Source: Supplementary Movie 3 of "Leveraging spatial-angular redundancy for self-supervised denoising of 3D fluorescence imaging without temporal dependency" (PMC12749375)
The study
The authors develop LF-denoising, a self-supervised neural network that removes photon noise from light field microscopy images, and test it in simulations and in living zebrafish, Drosophila and mice.

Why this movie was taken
It tests the method in a living mammal. The exposed liver of an anaesthetised wild-type C57BL/6J mouse was filmed by inverted scanning light field microscopy after intravenous WGA-AF488 and Alexa Fluor 647 anti-Ly6G antibody. On-screen colours: vessels magenta, neutrophils green. Short and long laser exposures alternate, giving nearly simultaneous low-signal ("Raw") and reference ("20× SNR") recordings; "LF-denoising" is the processed low-signal recording. All are 3D reconstructions. The movie opens with Raw and 20× SNR volumes side by side; a later close-up shows Raw, LF-denoising and 20× SNR, with an arrowhead labelled "Migrasome". The close-up has a clock in seconds, reading 6442 s in the last frame, during a replay; play speed there is ×400. Scale bar 20 µm.

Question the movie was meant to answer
How do the shapes and small structures of neutrophils and vessels in the processed recording compare with the raw and reference recordings over time?

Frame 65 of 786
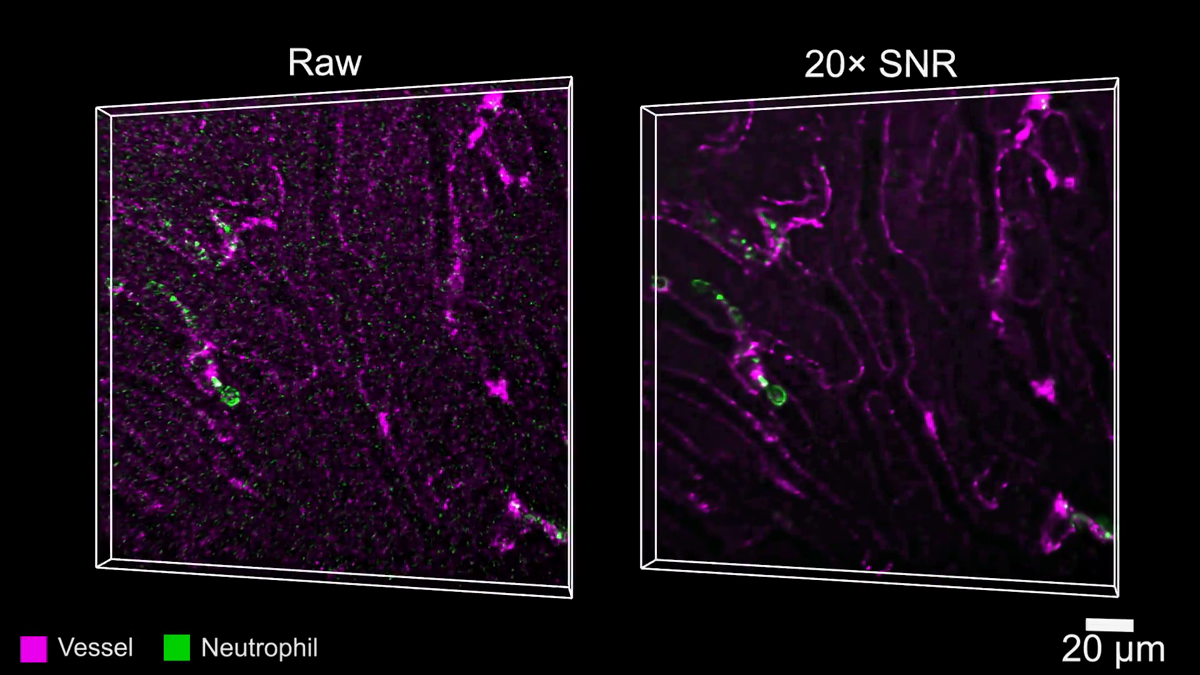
This is the liver's microcirculation in a living mouse: blood percolates through sinusoids, narrow capillaries lined by thin, fenestrated endothelium between plates of hepatocytes. WGA binds sialic acid and N-acetylglucosamine on the endothelial glycocalyx, outlining the vessel walls, while anti-Ly6G coats the neutrophil surface. In other work, neutrophils patrol these channels by adhering and crawling, and migrating cells can leave retraction fibres bearing migrasomes, vesicles of roughly 0.5–3 µm. The experiment asks whether such delicate membrane structures can be followed at low light, which matters because strong illumination can injure tissue and alter immune-cell behaviour.

At this moment the sinusoids appear as fine, often paired wall lines running roughly parallel and looping together. Brighter WGA clumps sit along them, possibly Kupffer cells that have captured the lectin, though vessel junctions could also contribute. One neutrophil shows as a Ly6G-lined ring about 7 µm across, as expected for surface labelling, touching a clump where both labels overlap. Ly6G-positive spots and small rings extend along the vessel beyond it; they could be membrane remnants or parts of other neutrophils, and one frame cannot show movement. The faintest endothelial walls, clear in the reference, nearly vanish into photon noise in Raw.

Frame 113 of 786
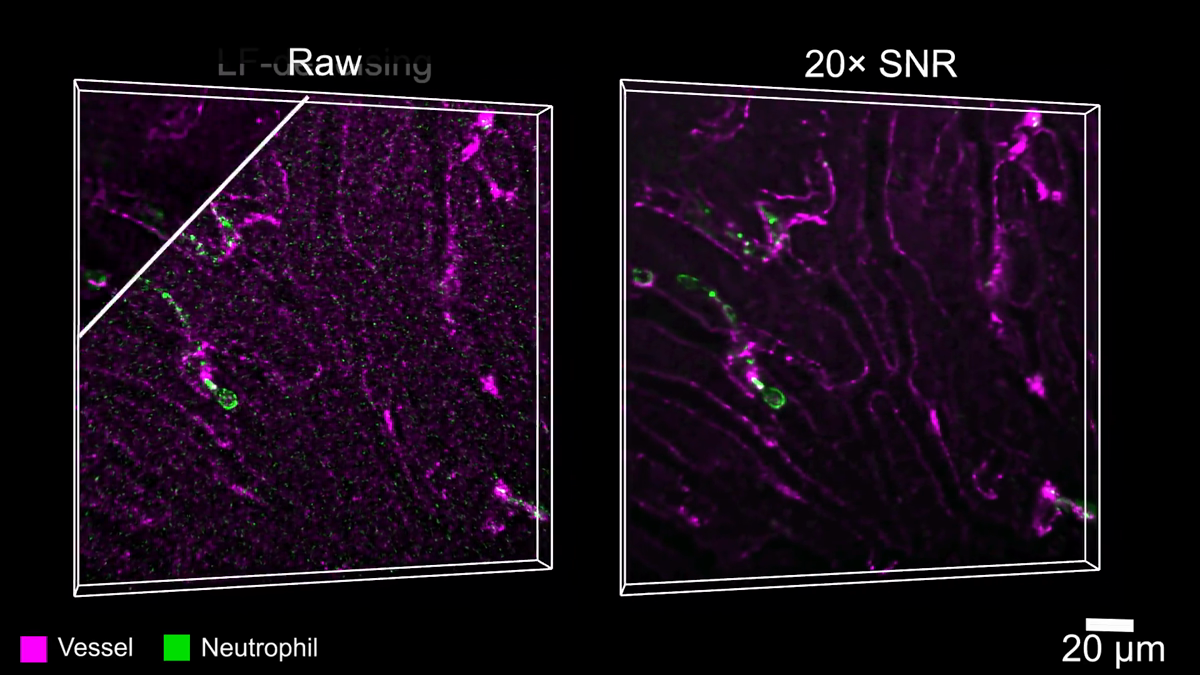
The neutrophils and sinusoids show no visible change here: every cell and wall keeps its shape and neighbours while the volume is turned, apparently at a single time point. This stillness is therefore not evidence that the neutrophils have arrested.

The change of viewing angle does help with anatomy. The round neutrophil stays against its WGA-bright clump, and the Ly6G-positive chain still follows the same vessel course, which supports real closeness rather than chance overlap, although the tilt is small. A second ring, about 8 µm across near the edge of the tissue, carries both labels. It is probably another neutrophil whose own surface sugars bind WGA, or one pressed against endothelium.

Where the LF-denoising result begins to replace Raw, a curled sinusoid and a pair of walls emerge from the noise and match the reference, as does a faint Ly6G patch between the walls. The low-light recording thus still held information about these thin endothelial and neutrophil surfaces.

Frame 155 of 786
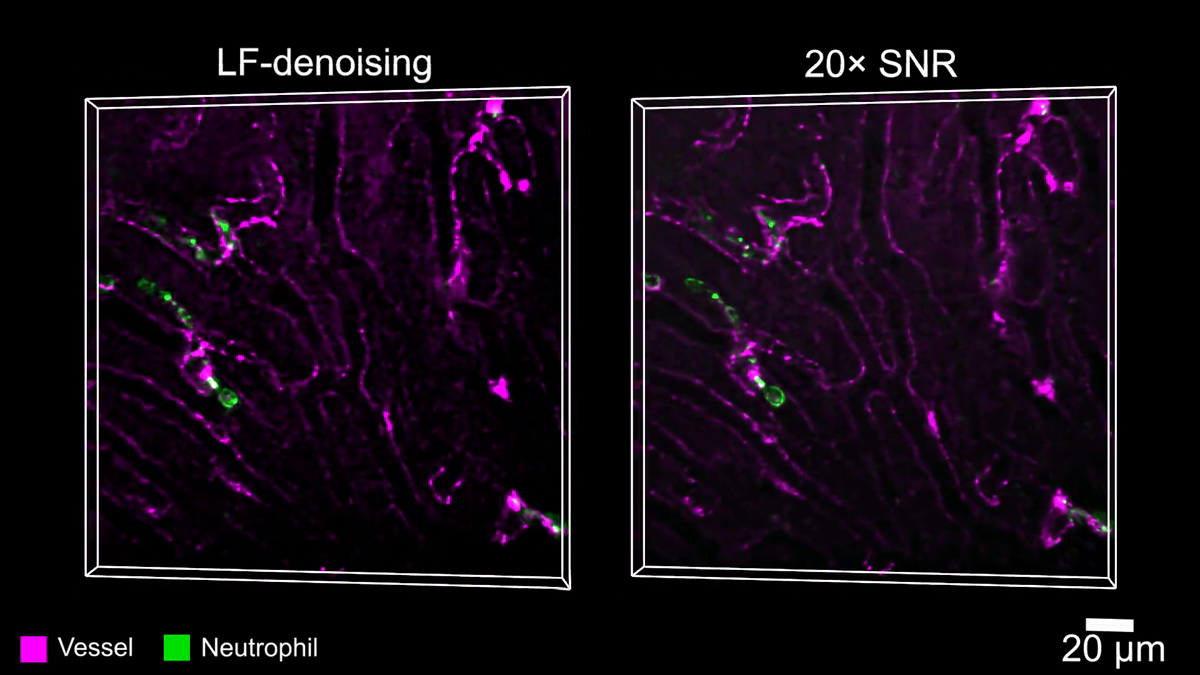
The liver still shows no visible change: every neutrophil and sinusoid keeps its place while the view turns, so the interval is informative about anatomy, not migration.

With the noise removed across the whole field, endothelial walls pair up along dark channels about 6–7 µm wide, probably sinusoid lumens. Their darkness suggests that little WGA remains free in the plasma, so blood flow would not show. A neutrophil, here about 7–8 µm across, would nearly fill such a channel and touch endothelium on both sides.

At the far end of the Ly6G-positive chain, the reference shows an elongated ring roughly 10 µm long. That is too large for a typical migrasome and more likely a second neutrophil stretched along the vessel, with the small spots between the two cells still ambiguous. The processed version breaks this ring into patches and makes some faint central walls discontinuous, so gaps or beading there should not be read as real membrane fragmentation.

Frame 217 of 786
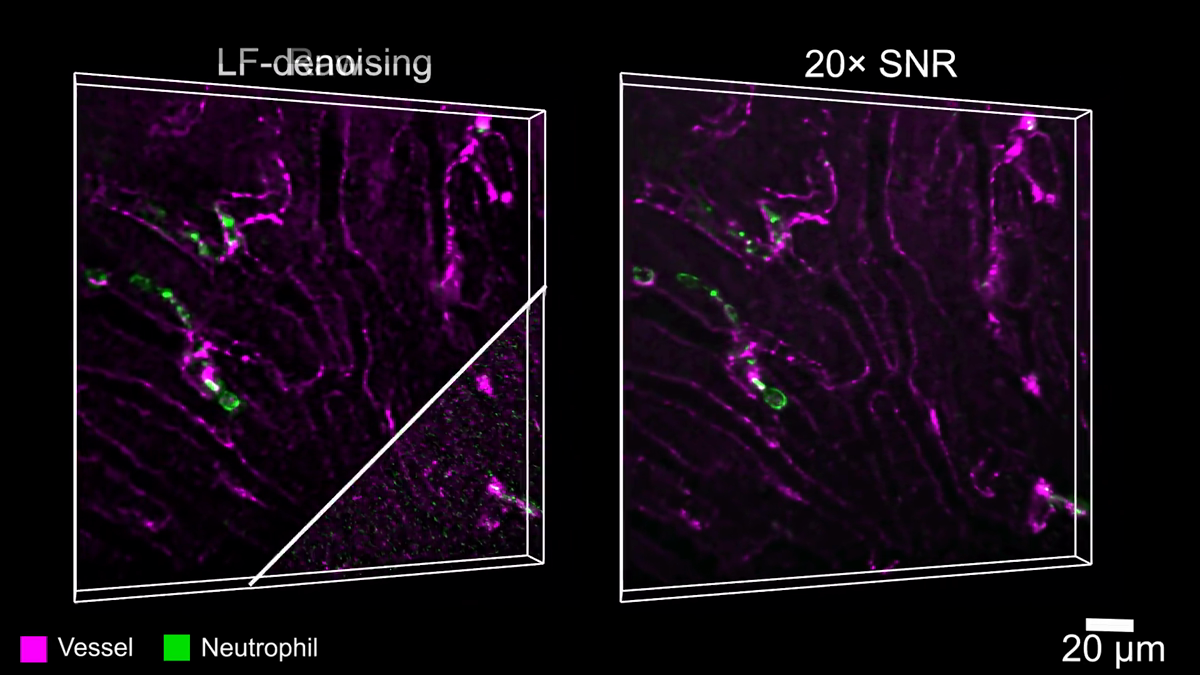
The neutrophils and sinusoids again show no visible change while the view swings back and forth, so nothing here speaks to crawling or arrest.

The tissue's far corner adds two cell-sized structures. A compact, angular WGA-bright body about 8–9 µm across carries no detectable Ly6G and has no obvious wall leading into it, which fits a Kupffer cell loaded with lectin somewhat better than a vessel junction, though no macrophage marker confirms this. Nearby, a Ly6G-positive strand at least 10 µm long extends from another WGA clump to the volume's edge. It is probably a neutrophil elongated along a sinusoid and touching the clump.

As Raw returns, both bright structures persist, but the small curled endothelial wall beside them fades into noise. The scattered Ly6G specks that appear there have no counterpart in the reference, so they are photon noise and not shed neutrophil membrane; a migrasome could not be identified from such specks alone.

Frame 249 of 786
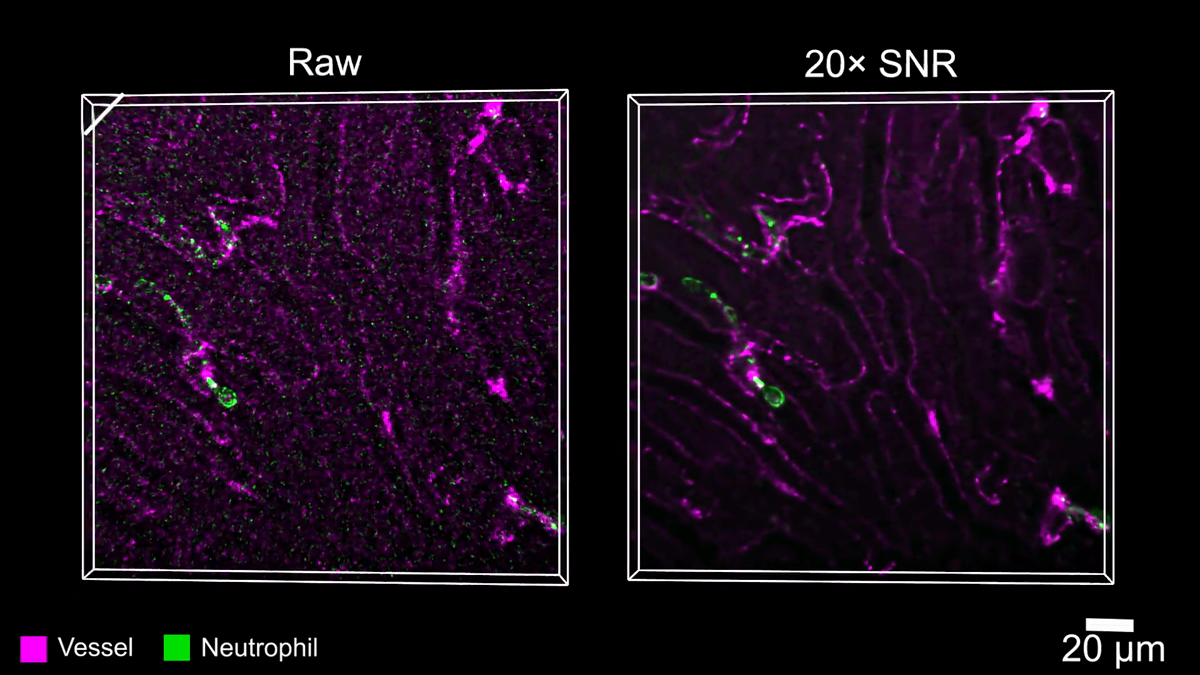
The neutrophils and sinusoids again show no visible change: the view turns back to face-on and Raw replaces the processed volume, so nothing here reports crawling or flow.

What survives in Raw probably reflects how much label each surface carries. The round neutrophil keeps its Ly6G ring, and a WGA-rich tract about 90 µm long also persists. That tract is thick and beaded, perhaps where lectin-loaded Kupffer cells line a sinusoid. The thin central endothelial walls mostly break up or disappear.

A second Ly6G-positive group sits around the forked WGA-bright structure. In the reference it includes separate spots roughly 2 µm across, within migrasome size, but they could equally be patches on a neutrophil's surface, since no retraction fibre or movement is seen. The processed volume had merged some of these into larger patches, so the number and outline of such small membrane structures need checking against the reference.

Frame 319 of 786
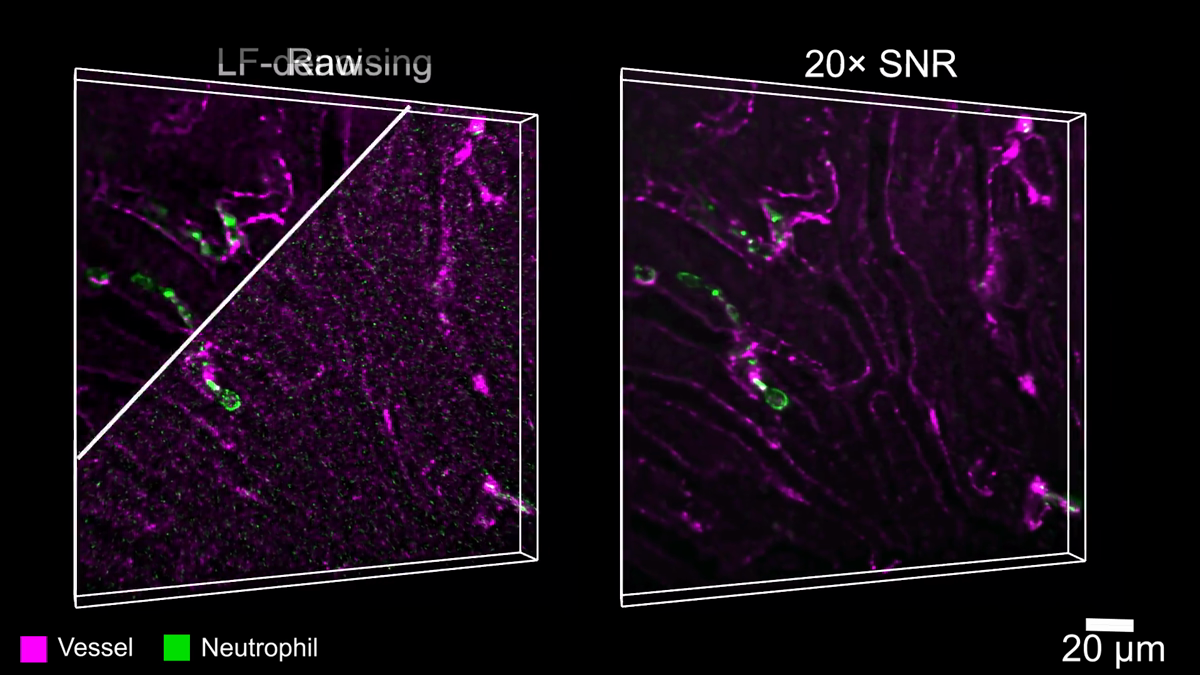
The neutrophils and sinusoids again show no visible change: their shapes and contacts hold while the same volume turns, so crawling and migrasome release remain untested.

The reference does clarify the Ly6G-positive chain. It contains an oval outline about 10 µm long, a compact spot roughly 2 µm across and a smaller hollow oval leading to the WGA-bright clump. The spot fits migrasome size, but it could also be a constricted neck within one stretched neutrophil, since no clear retraction fibre joins the pieces. As denoising returns, this chain appears as coarser patches, so the outlines that would separate these possibilities are weaker there.

The ring-shaped cell at the tissue edge has stronger WGA on the side meeting a sinusoid wall. This somewhat favours a neutrophil pressed against endothelium over uniform lectin binding to its own surface.

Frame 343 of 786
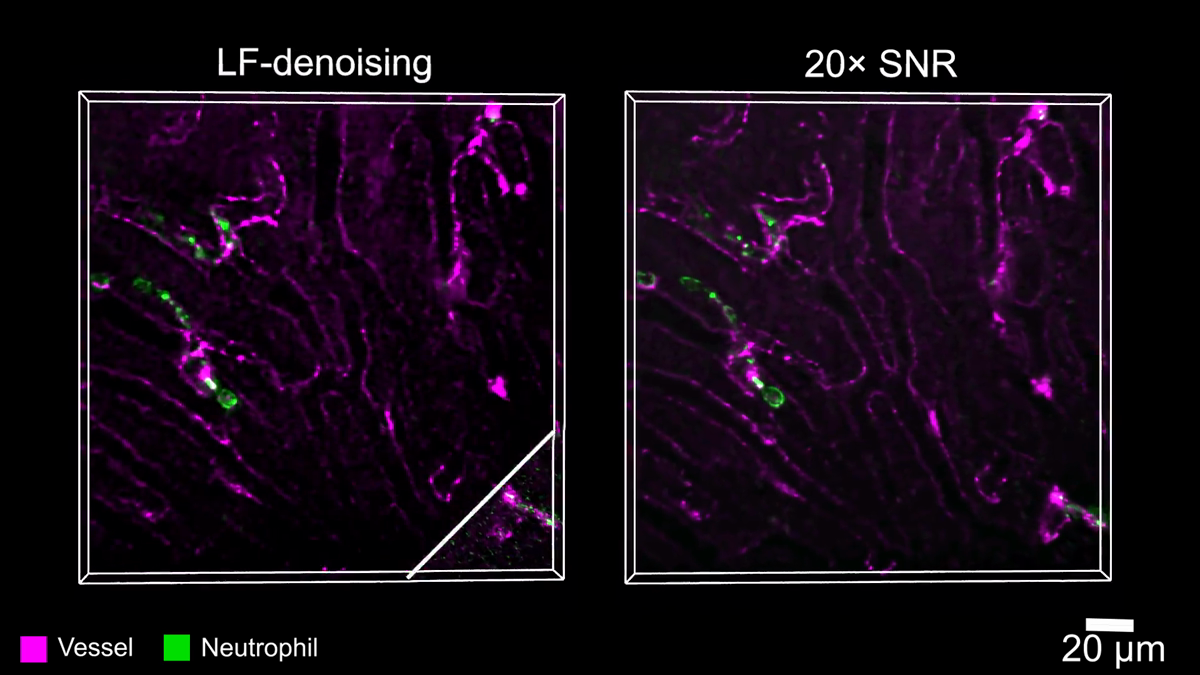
The neutrophils and sinusoids still show no visible change: each cell keeps its shape and neighbours as the same volume turns back to face-on, so this interval adds anatomy but no evidence of crawling or flow.

A spindle about 9 µm long, rich in WGA, lies in line with a thin central sinusoid wall that continues from both its ends. It is probably the thicker nuclear region of an endothelial cell or a flattened Kupffer cell. It stays visible in Raw, while the wall around it emerges clearly only after denoising. Beside the beaded tract, fine walls recovered by denoising curve around a gap about 20 µm across, also present in the reference; the gap is roughly hepatocyte-sized, though hepatocytes are unlabelled.

The round neutrophil's Ly6G rim becomes patchier and its centre less hollow once denoised, whereas the reference keeps a clearer ring. That unevenness should not be read as receptor clustering or polarisation before migration.

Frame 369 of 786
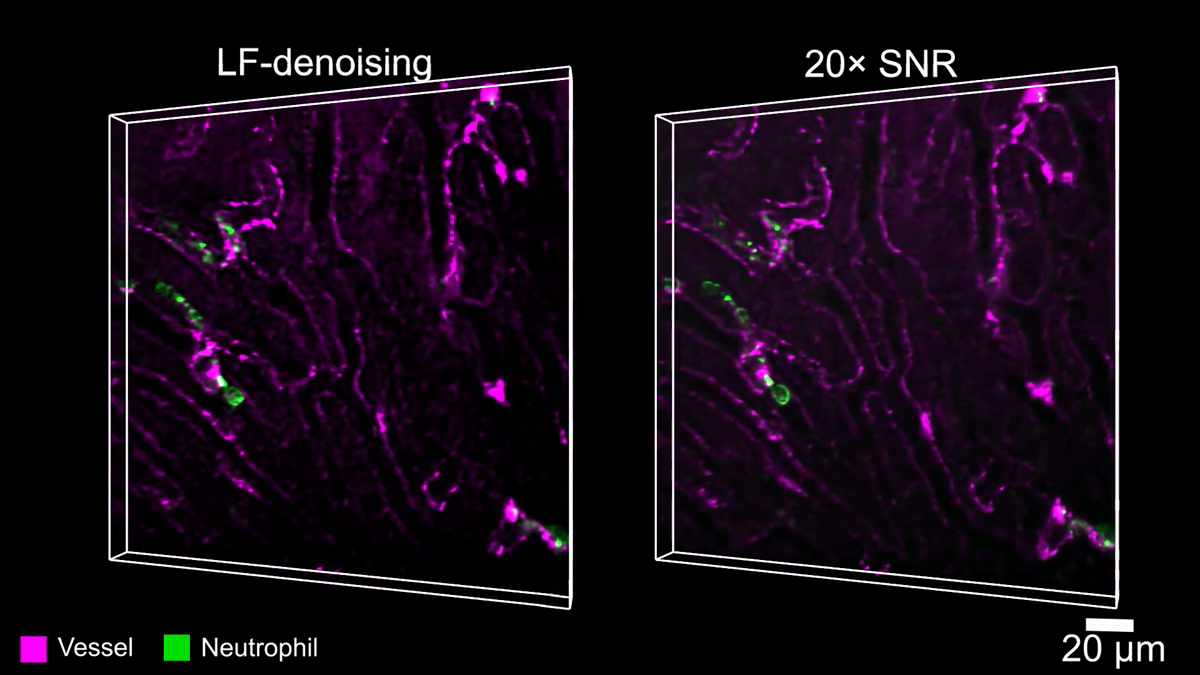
The neutrophils and sinusoids show no visible change. The same volume turns, so crawling, flow and migrasome release remain untested.

Denoising now covers the corner where a neutrophil probably lies stretched along a sinusoid. There, WGA-rich strands spread from a bright clump into a small forked or triangular arrangement, as in the reference, and a Ly6G-positive band leads from the clump to a brighter patch at the volume's edge. As the view tilts, this patch shows on either side of the WGA spots it had largely overlapped. That favours neutrophil and endothelial or macrophage membranes lying side by side over one membrane carrying both labels. The cell is cut off by the edge, so its faint middle and brighter end cannot be read as tail and front.

Faint WGA strands also seem to approach the angular WGA-bright body, so it may be less isolated from the sinusoids than I suggested; a Kupffer cell attached to endothelium would still fit.

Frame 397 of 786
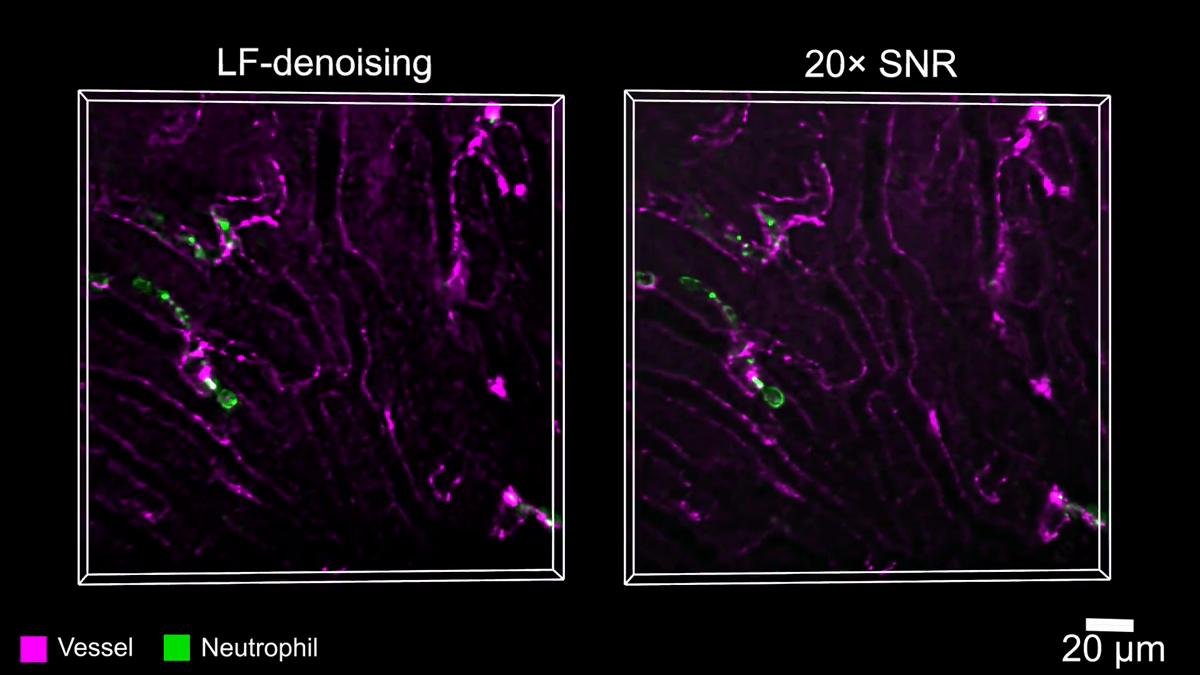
The neutrophils and sinusoids show no visible change: every cell keeps its shape and contacts as the same volume turns back to face-on, so crawling, flow and migrasome release remain untested.

The turn does inform the contact between the round neutrophil and its WGA-rich clump. A short rod, roughly 5 µm long and bright for both labels, bridges them and stays doubly labelled at every angle, unlike the corner patch, where Ly6G and WGA partly separated with tilt. The rod could be a neutrophil protrusion or tail whose own sugars bind WGA, or neutrophil membrane pressed against a Kupffer or endothelial cell more closely than this imaging resolves. In other work WGA also labels retraction fibres and migrasomes, but the rod seems too thick for a fibre, and only movement could show whether it trails the cell. The denoised volume keeps this bridge, although the neutrophil's rim is less even than in the reference.

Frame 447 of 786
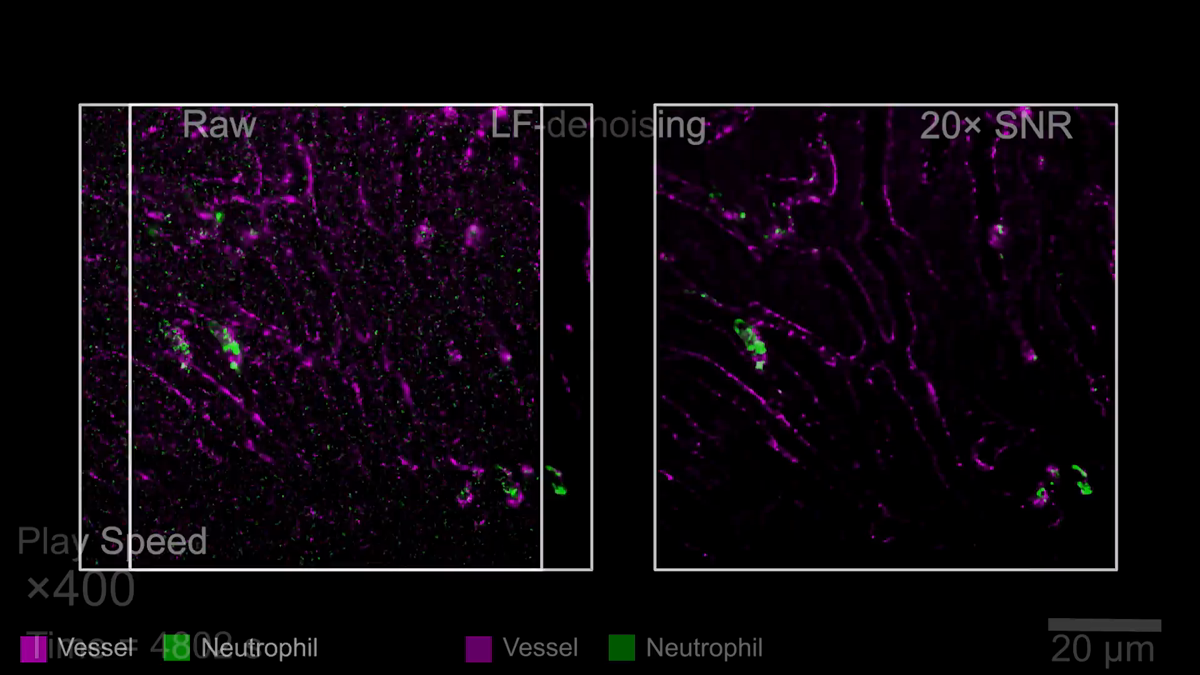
The neutrophils now occupy different places while the sinusoid scaffold stays put: the curled wall, the paired central walls and the spindle all keep their positions in the reference. The volume only turned until shortly before this, so the movie has jumped to another time, with a clock near 4800 s fading in. The round neutrophil, its doubly labelled rod and the Ly6G-positive chain are gone. A ring and bright Ly6G patches, together about 20 µm long, lie near the former WGA clump, and a hooked Ly6G-positive body about 13 µm long lies in the far corner. This fits intravascular crawling or turnover, but no path was shown, so these cells cannot be matched to the earlier ones.

The WGA clumps and beaded tract are also much reduced, perhaps through lectin uptake, movement of the carrying cells or bleaching, although a thinner depth range could hide both clumps and neutrophils. The doubled neutrophils beside the reference are overlapping views, not cell pairs.

